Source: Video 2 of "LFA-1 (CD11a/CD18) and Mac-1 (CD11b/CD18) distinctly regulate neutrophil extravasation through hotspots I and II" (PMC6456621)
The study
The authors use two-photon microscopy in living, anaesthetised mice to follow neutrophils as they leave blood vessels of the cremaster muscle after an inflammatory stimulus, and ask which path they take through the vessel wall and what the integrins LFA-1 and Mac-1 do on the way.

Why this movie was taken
It is a long recording of one vessel region in a LysM-GFP mouse, with the exposed muscle superfused with the bacterial peptide fMLP (1 μM) as attractant. Green is LysM-GFP, marking neutrophils. Red is most likely Texas Red dextran injected into the blood to label the vessels (method stated in general, not for this movie). Single panel, a 3D view with a reference grid. According to the methods, stacks are 25–30 µm deep in 1 µm steps, taken every 30 s. The printed clock runs from 0 to 4 h 09 min; whether zero is the exact moment of stimulation is not stated. Scale bar 50 µm.

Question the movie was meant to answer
Where along the vessel do neutrophils leave, and does this change over time after stimulation?

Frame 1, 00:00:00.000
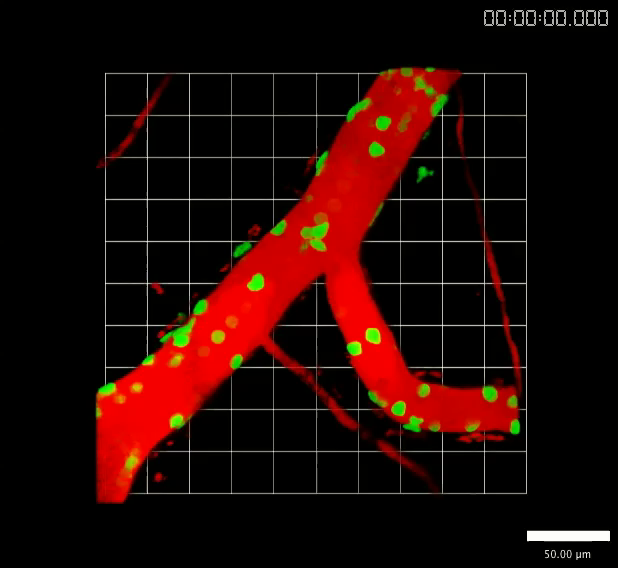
This is a branched venule in the cremaster muscle, about 40 µm wide with a narrower side branch and capillary-sized vessels nearby. The width, and the neutrophils along its wall, fit a postcapillary or collecting venule, where neutrophils usually leave the blood. Its wall is an endothelial layer backed by pericytes and basement membrane, all unlabelled here.

In inflamed venules generally, selectins slow neutrophils into rolling. Chemoattractant signalling then activates the integrins LFA-1 and Mac-1, which bind endothelial ICAM-1 so that cells arrest, crawl and cross the wall. fMLP acts on neutrophil formyl peptide receptors. The experiment asks where crossing happens and whether those sites shift over hours.

Recruitment is already under way at clock zero. Dozens of LysM-GFP neutrophils lie along the wall of both trunk and branch, some rounded, some flattened against it, with a small cluster near the fork; a still cannot separate rolling from firm arrest. Fainter ones probably lie deeper, seen through the plasma label. Very few are outside: one irregular, probably motile cell beside the upper trunk and a few hugging the opposite outer edge, which may still be crossing. The dextran stays sharply confined to the lumen, so there is no gross leak; the small dextran-positive bodies along the wall are probably perivascular macrophages that took it up.

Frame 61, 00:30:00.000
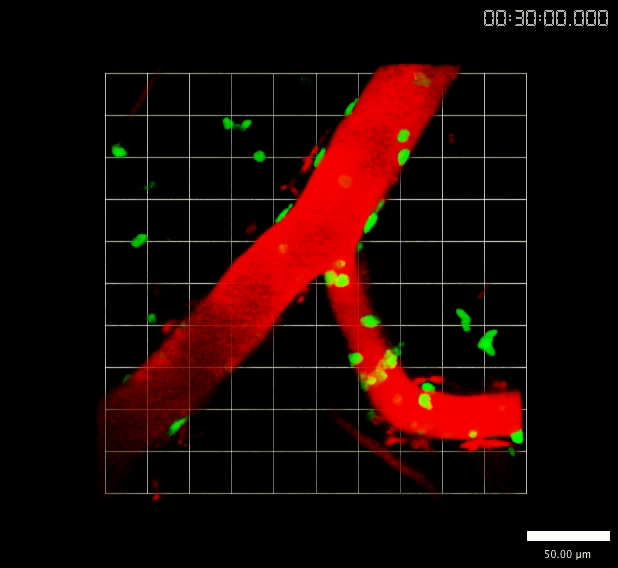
Neutrophils appear in the tissue, and at least one probably leaves beside the fork. The upper trunk loses about half its visible neutrophils between 5 and 6 min, before more than stray cells appear outside, so mass crossing is unlikely. Some may have rolled on or detached, but plasma in the lower trunk and nearby capillaries dims steadily, so a focal shift probably hides many.

From about 15 min, neutrophils appear in the surrounding muscle, about six on one side of the trunk by 20 min. Some lie nearly 90 µm from it, elongated or bent like migrating cells, so they may have left other vessels.

In the outer corner of the fork, a small GFP spot against the wall at about 20 min grows to a whole cell by 24 min. It then crawls away at roughly 10 µm/min and is about 45 µm out by 27:30. A neutrophil emerging through the wall would look like this, although one rising from deeper tissue could too. Just beside it a flattened cell barely moves, perhaps firmly adherent or held within the wall.

Neutrophils keep gathering at the branch's bend, while a chain beside the dextran-positive bodies on the lower trunk dwindles. Dextran stays confined, so any exit caused no gross leak.

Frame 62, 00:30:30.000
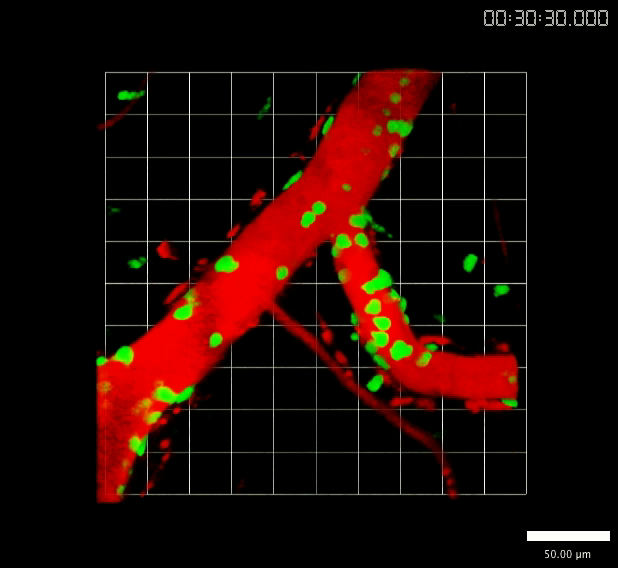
The neutrophils probably have not surged in number; far more of those on the near wall can now be seen. The vessels, perivascular bodies and cells jump together by about 20 µm and a capillary joining the trunk appears, so the field or imaged depth was reset, possibly with an unclocked gap, and individual tracks are unreliable. Fresh arrivals from the blood could add some cells, but the new count is not a 30 s response.

Neutrophils are densely held along the branch, especially approaching its bend, and are scattered on the trunk. This supports the bend as a favoured adhesion site. A faint cell outside it is now distinct, and at the fork slender processes extend beyond the wall beside a neutrophil, perhaps one crossing, though no passage is resolved.

Neutrophils also reappear on the lower trunk, so depth had hidden at least some of those that seemed to leave it. Dextran remains confined, with no gross leak.

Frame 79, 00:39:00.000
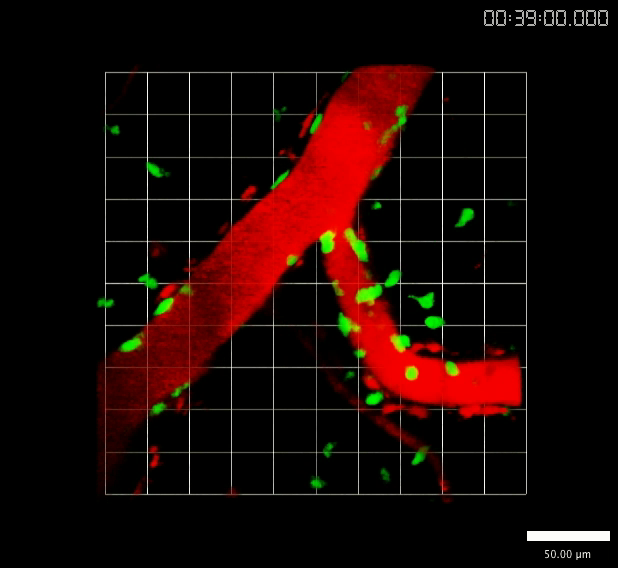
Neutrophils leave the branch just before its bend, through the inner side of the curve. Two that bulge from this wall at 32–33 min lie just outside by 34 min and are free by 35 min, and a third emerges from the same stretch at 37–39 min. By 39 min these three sit about 10–20 µm from the wall, one drawn out with slender processes like a crawling cell. Meanwhile the dense group within the branch thins from roughly twenty cells to about a dozen. The order of bulging, separation and crawling makes this a local exit, although the route through endothelium and pericytes is unlabelled. The capillary and lower trunk also dim, so a depth shift may hide some wall cells.

On the trunk, a chain near the fork disperses within about 90 s, as weakly held or crawling cells would. A later cluster gathers at the fork's corner. Flattened neutrophils on the opposite wall stay put, suggesting firm adhesion or retention within the wall. The scattered cells near the capillary have no traceable origin. Dextran remains confined, so these exits caused no visible leak.

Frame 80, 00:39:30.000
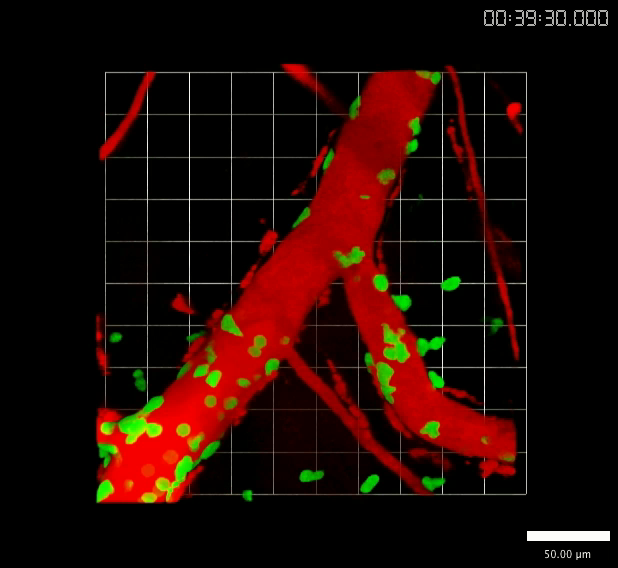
Neutrophils are held along the lower trunk in much larger numbers than the last frames suggested, about thirty against a handful at 39 min. This is probably not a 30 s influx: the vessels jump by roughly 25 µm and several capillaries reappear, including the one joining the trunk, so field or depth was reset again, possibly with a dextran top-up or an unclocked gap.

The trunk cells take two broad forms. Rounded ones, seen through plasma, may be rolling, newly arrested or still in the bloodstream. Flattened or clumped ones line both edges, one with a slender process, as crawling, integrin-bound cells would be. This corrects the earlier reading that the lower trunk had largely emptied and that the branch bend was distinctly favoured; adhesion is at least as dense here.

The branch still holds clusters before its bend, with several neutrophils just outside its inner curve, consistent with continued local exit. Few lie beside the crowded trunk, so adhesion there may not yet mean crossing. Dextran shows no gross leak.

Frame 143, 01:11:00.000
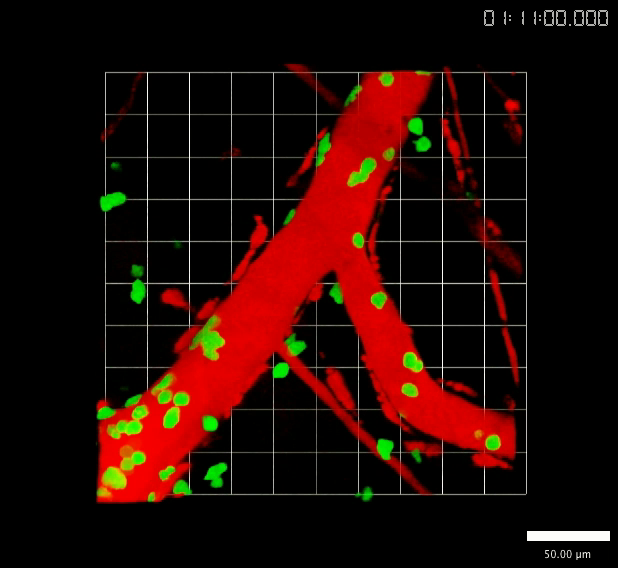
Neutrophils leave the branch one after another, and later the trunk too. On the inner side of the branch's curve, one pulls free at 40:30–42:00 with a thin tail trailing to the wall. From 44:00 to 47:30 another draws across the same stretch as a thin strand and follows it out. About 40 µm further along, a third squeezes through a narrow neck from 49 min, and its tail lets go by 53 min. Each passage takes a few minutes, and reuse of one stretch fits a shared permissive site. At 42–46 min two more move from the branch wall facing the trunk into the space between, so exit is not confined to one side.

The cluster before the bend then disperses. By 71 min the branch holds a few mostly rounded cells, with none outside its inner curve.

At about 60 min a cluster tightens on the trunk beside the joining capillary. Below that junction, a row long held along the trunk wall spreads outward at 1:00–1:06, and several neutrophils separate into the muscle, one trailing a thin process. Adhesion there therefore can lead to exit, though only after a delay.

Tissue cells turn over rather than steadily piling up. Dextran remains confined throughout.

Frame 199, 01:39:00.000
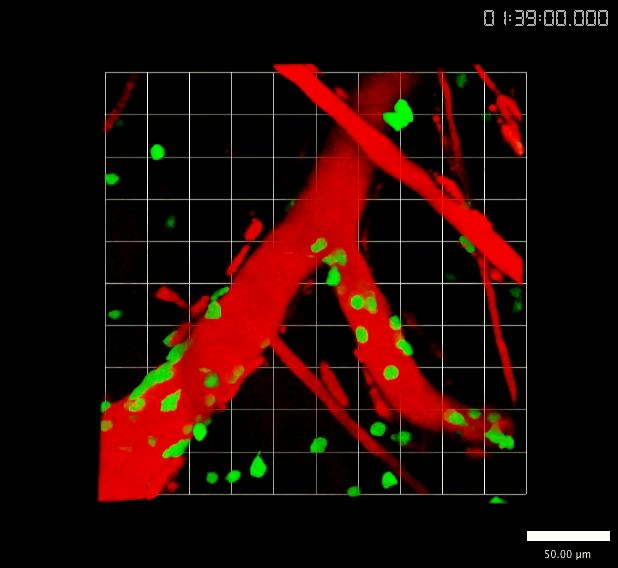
Neutrophil adhesion returns to the branch and the fork, while exit continues on the branch wall facing the trunk. By 1:13 a neutrophil seen at that wall near the fork at 71 min has pulled away, a short tail trailing toward the wall. At 1:30–1:33 another moves from the wall near the bend to just outside it, then stays there. No such exit appears on the inner side of the curve, so the favoured side has probably switched for now.

The branch refills from a few cells to more than a dozen by 99 min, first near its origin, then at and beyond the bend. At the fork, pairs and small groups form from about 80 min, ending with a neutrophil in the angle between trunk and branch, a possible exit. Recruitment therefore probably waxes and wanes.

The lower trunk stays crowded until about 94 min. By 99 min its interior thins, leaving flattened, end-to-end neutrophils along the wall beside the dextran-positive perivascular bodies, as if firmly adherent, crawling or partly through. Nearby tissue cells fluctuate, then reach about ten between trunk and branch.

A crossing vessel emerges as the upper trunk dims, so depth is drifting and emptiness there is unreliable. A bright clump over that trunk is probably extravascular. Dextran remains confined.

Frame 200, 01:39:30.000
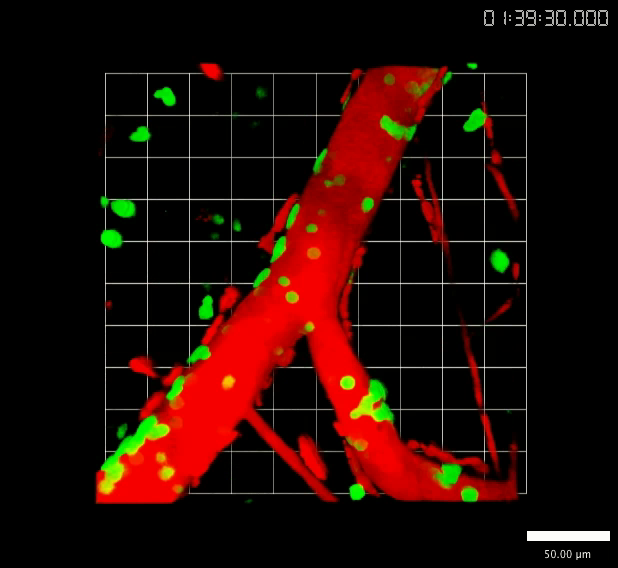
Neutrophils on the trunk wall facing away from the branch look firmly held rather than passing. The vessels jump by about 45 µm, the crossing vessel vanishes and the upper trunk brightens, so field and depth were reset. Allowing for that shift, the end-to-end neutrophils on the lower trunk still sit beside the same perivascular bodies. More lie flattened lengthwise up the same edge, as adherent or crawling cells would, and one sits just outside it.

On the branch, a clump of several neutrophils straddles the wall on the inner side of the bend, where two sat before. It may be a local adhesion and exit site, but whether the cells are inside, within or outside the wall is unresolved, and its growth could be depth or an unclocked gap.

The upper trunk carries a dozen or more neutrophils, confirming that its emptiness was a depth effect. Most tissue cells between trunk and branch left the field, so their loss is not biological. Dextran shows no gross leak.

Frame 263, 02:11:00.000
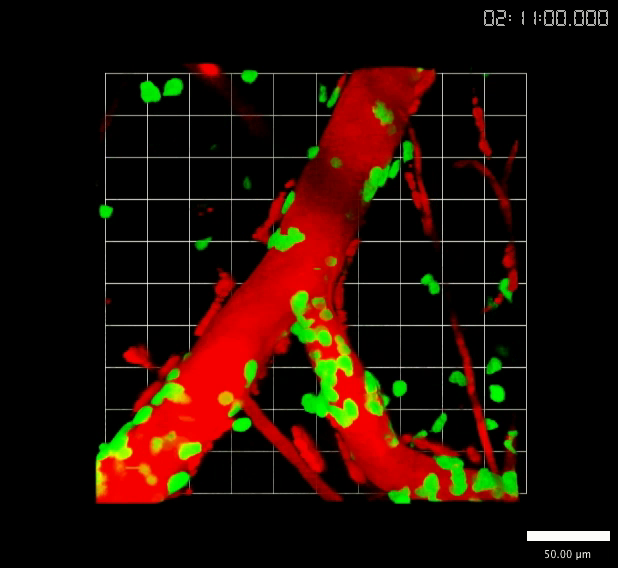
Neutrophils leave one after another through one stretch of the branch wall, on the inner side of its bend and within the stretch used before 53 min. A clump persists there as cells come off its tissue side: one is free by 1:48, another trails a tail and separates at 1:54:30, and more follow at 1:56 and 1:59–2:01. From 2:02 two or three pull out together in a short chain, tied to the wall by a thin process until 2:05. At least six exits can be followed, then the cells spread out. Other work links such sites to gaps between pericytes aligned with thin basement membrane (PMC6530229), both unlabelled here.

The wall facing the trunk also releases neutrophils, one by 1:45 and another at 2:03–2:05, and a clump then straddles it.

Dextran puffs out beside the inner clump at 1:53:00 and 2:05:30, each seen in a single frame. The second coincides with release of the chain, which suggests a brief gap that reseals within about 30 s. Most exits show no puff.

Adhesion also broadens along the distal branch and toward the fork. On the lower trunk the end-to-end row persists with few cells outside, so dense adhesion alone does not predict exit.

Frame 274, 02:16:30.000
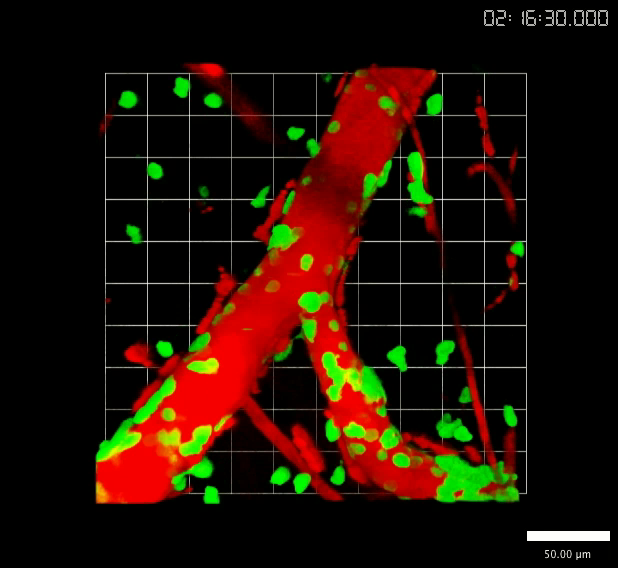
Neutrophils keep leaving the branch through two stretches of its wall, on opposite sides. On the inner side of the bend, a cell bulges from the clump by 2:14 and lies just outside by 2:15. At 2:15:30 its thin tail still points back to the clump's edge, and by 2:16:30 it has drawn in. The tail is probably its uropod; in other work this rear end stays trapped at the vessel wall until its integrins close (PMC10431918). Dextran puffs out beside the bulging cell at 2:14:00 and is gone 30 s later, so the opening that lets plasma through is brief.

On the wall facing the trunk, the straddling clump detaches within about two minutes, and two or more neutrophils move roughly 45 µm along the capillary, near 10 µm/min, as crawling cells do.

In the distal branch, neutrophils pack into a continuous mass, perhaps by mutual recruitment (LTB4 is one candidate), though whether they are inside or outside is unresolved. Several also appear beside the lower trunk.

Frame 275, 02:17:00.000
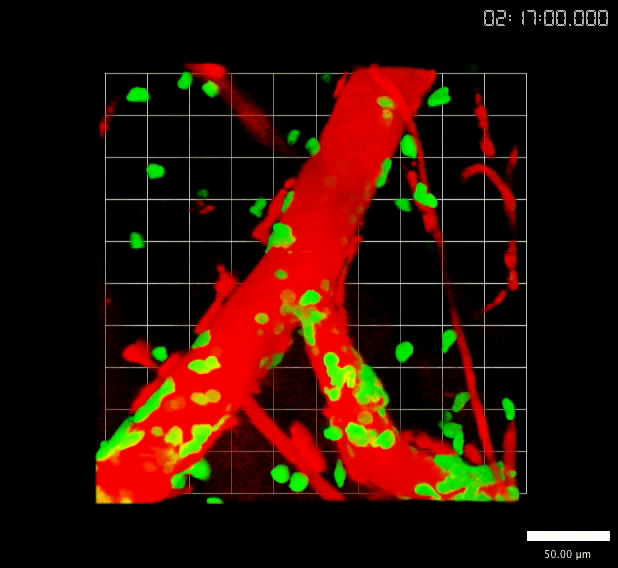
The neutrophils carry on as before, with firmly held wall cells staying put while tissue cells crawl. The dextran brightens sharply, yet the vessels barely move, so this is probably a top-up or a change in settings, perhaps with a brief unclocked pause. The brighter plasma could mask fainter neutrophils, so the near-empty upper trunk is not evidence of detachment.

Three groups barely change: the clump bulging from the branch's inner bend, the end-to-end row on the lower trunk, and a trunk clump beside a perivascular body, where a short process now points along the wall. Of two flattened neutrophils on the upper trunk's edge, one is gone; whether it detached, crossed or was masked is unclear. At the fork, neutrophils now spread in a branched shape across the corner, as crawling cells would.

Most tissue neutrophils shift by only several micrometres, and a group near the upper capillary separates, consistent with migration. A faint dextran haze appears beside the vessels; because it comes with the brightening, it does not yet establish a leak.

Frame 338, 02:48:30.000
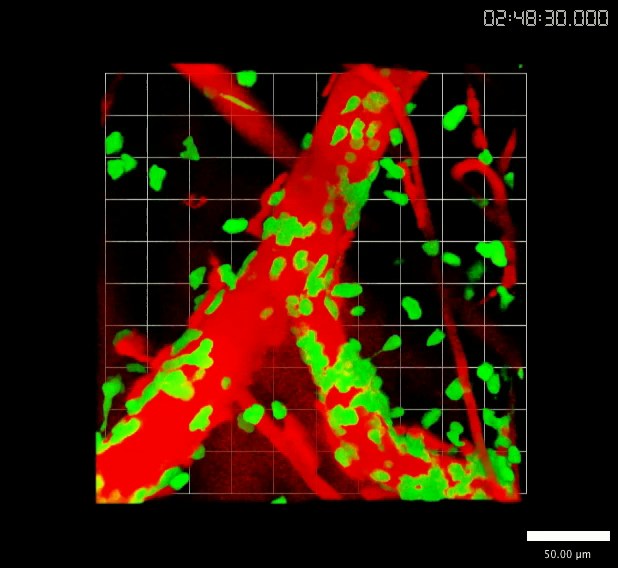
Neutrophil exit from the branch intensifies on both sides and spreads toward the fork. On the wall facing the trunk, a file of joined cells threads out through one narrow point at 2:25–2:27 and is free by 2:28. Others follow there at 2:36 and 2:45, the last with a thin tail. The long-favoured clump on the bend's inner side still bulges, and two cells leave it at 2:43–2:46. One of these remains tied to the wall by a thin process, probably its uropod, from 2:45 through 2:48:30. By 2:38 several also lie at or just outside the wall nearer the fork, and about ten occupy the adjacent tissue, where numbers fluctuate as cells migrate through.

Dextran escapes on this inner side near the fork in pulses: faintly at 2:24, then as diffuse plumes at 2:27 and 2:34, each rising within 30–60 s and fading over minutes. Repetition at one place points to focal plasma leakage. The plumes start nearer the fork than the busiest exit point, so crossing need not cause them; endothelial contraction is one alternative.

Adhesion also climbs the trunk. Its upper edge gathers a dense cluster by 2:48, while the patch beside the joining capillary disperses after 2:43, so favoured adhesion sites keep shifting.

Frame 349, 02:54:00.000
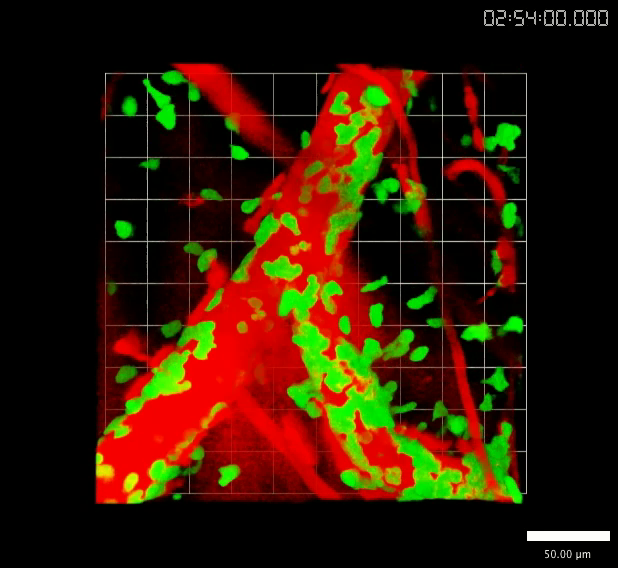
Neutrophils now leave the branch several at a time, through the wall between its bend and the fork. The neutrophil trailing a thin process stays tethered until at least 2:51:30, its tail stretched to about 25 µm by 2:50. Its rear therefore releases very slowly, over more than six minutes in all. In other work, the uropod stays caught at the wall until its integrins close (PMC10431918). From 2:51 more bulge from this stretch, and by 2:52–2:54 elongated cells project outward, some in short files. Probably they share one permissive patch of wall, or followers are drawn by signals from earlier leavers.

Dextran escapes again on this side at 2:50:30. Unlike earlier plumes it does not clear: it surges again at 2:52:30 and is still bright at 2:54, while several neutrophils are part-way out. The overlap ties leakage to heavy exit more closely, though a shared weak junction could explain both without crossing causing the leak.

Adhesion extends along the upper trunk's edge, and by 2:54 a clump bulges from the branch wall facing the trunk, where neutrophils left earlier. The lower-trunk row persists with few cells outside.

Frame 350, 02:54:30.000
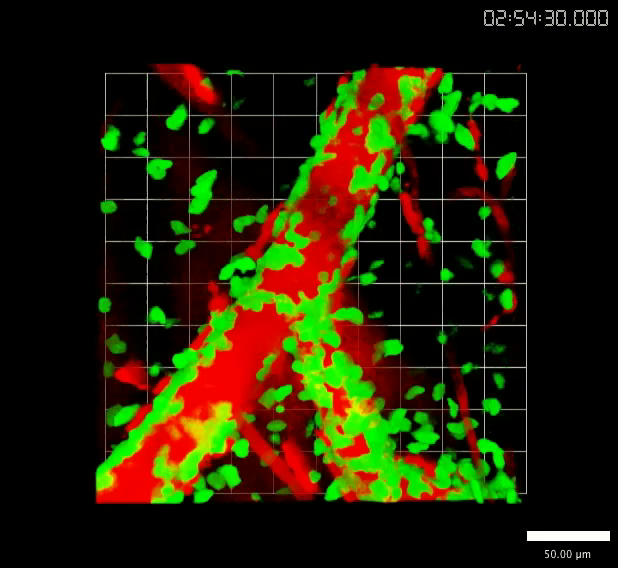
Neutrophils now line much more of the trunk as well as the branch, so adhesion is probably no longer confined to a few patches. The trunk carries nearly continuous chains along both edges, and a broad sheet covers its lower part near the joining capillary. This is not a 30 s response: crawling cells would move only about 5 µm, yet almost every tissue neutrophil is in a new place. The vessels shift by about 15 µm and the crossing vessel fades, so depth was reset, probably with an unclocked gap. Individual exits cannot be followed across it.

The files that projected from the branch are gone, but rounded neutrophils still bulge from that wall. Several neutrophils now occupy the space between the trunk and branch, which held few before, and others sit beside the upper trunk. Exit may therefore be broadening, though depth could reveal some. The dextran plume beside the branch drops to a faint haze near the fork, which the unclocked gap could also explain.

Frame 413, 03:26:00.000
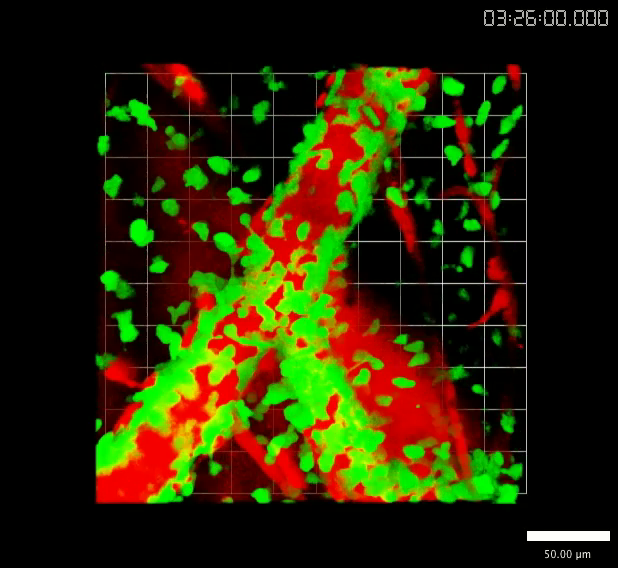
Neutrophils leave the branch in a broad front, and the trunk wall opposite begins to release them too. The lining becomes a nearly continuous layer by 3:05. At 3:10–3:15 many rounded or finger-like cells bulge side by side from the stretch between fork and bend, and by 3:21 several have moved outward, some drawn out with thin tails, probably uropods. The exit zone has widened well beyond a single clump, perhaps through shared gaps or because early leavers prepare the wall; in other work adherent neutrophils create hotspots for followers (PMC10407253). Cells also project into the angle facing the trunk.

On the trunk wall away from the branch, neutrophils cluster around a dextran-positive perivascular body. From about 3:04 they project past it, and by 3:11 a group spreads from the wall into the muscle, consistent with local exit.

Plasma escapes from the branch in repeated pulses, at 3:09, 3:19 and 3:25–3:26, the last spreading about 60 µm to the nearby capillary and the largest so far. The first accompanies the start of the exit wave, so leakage comes with it rather than only after it. Each earlier pulse fades, which suggests resealing. A short haze beside the perivascular body at 3:12:30 suggests leakage there too.

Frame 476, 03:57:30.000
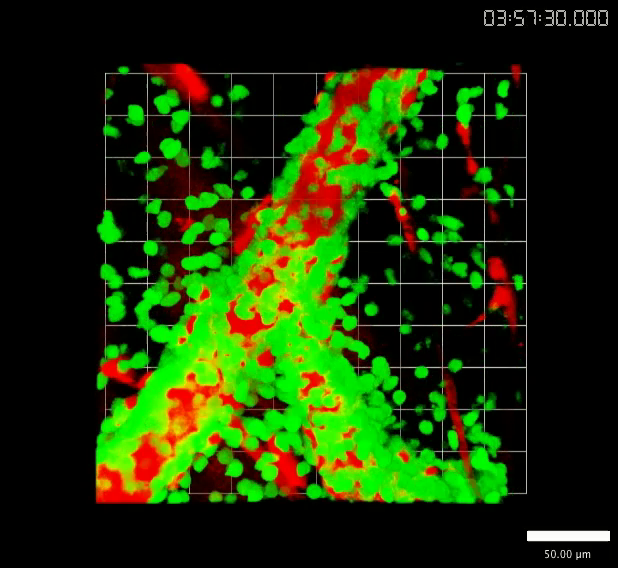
Neutrophil exit from the trunk grows until the branch no longer dominates. Around the perivascular body on the trunk wall opposite the branch, neutrophils form a ring at about 3:28, then a dense extravascular group by 3:42. By 3:47–3:52 they spread into the muscle, some in short files, and the tissue on that side stays much more populated. This sequence supports continued local exit there. Neutrophils also fill the angle between trunk and branch and bead along the branch's outer wall, while the vessel lining becomes almost continuous.

Dextran beside the branch falls to about a third by 3:31, then surges at 3:33 to the highest level yet as a row of finger-like neutrophils projects from the wall. Smaller pulses follow at 3:38, 3:40 and 3:47, with haze between trunk and branch at 3:36. Nearly all of it is gone by 3:57 despite abundant neutrophils outside. Leakage is therefore episodic, which argues against lasting junction damage.

Many tissue neutrophils look rounder from about 3:42, perhaps because uniform fMLP or receptor desensitization weakens polarity; declining tissue health is another possibility.

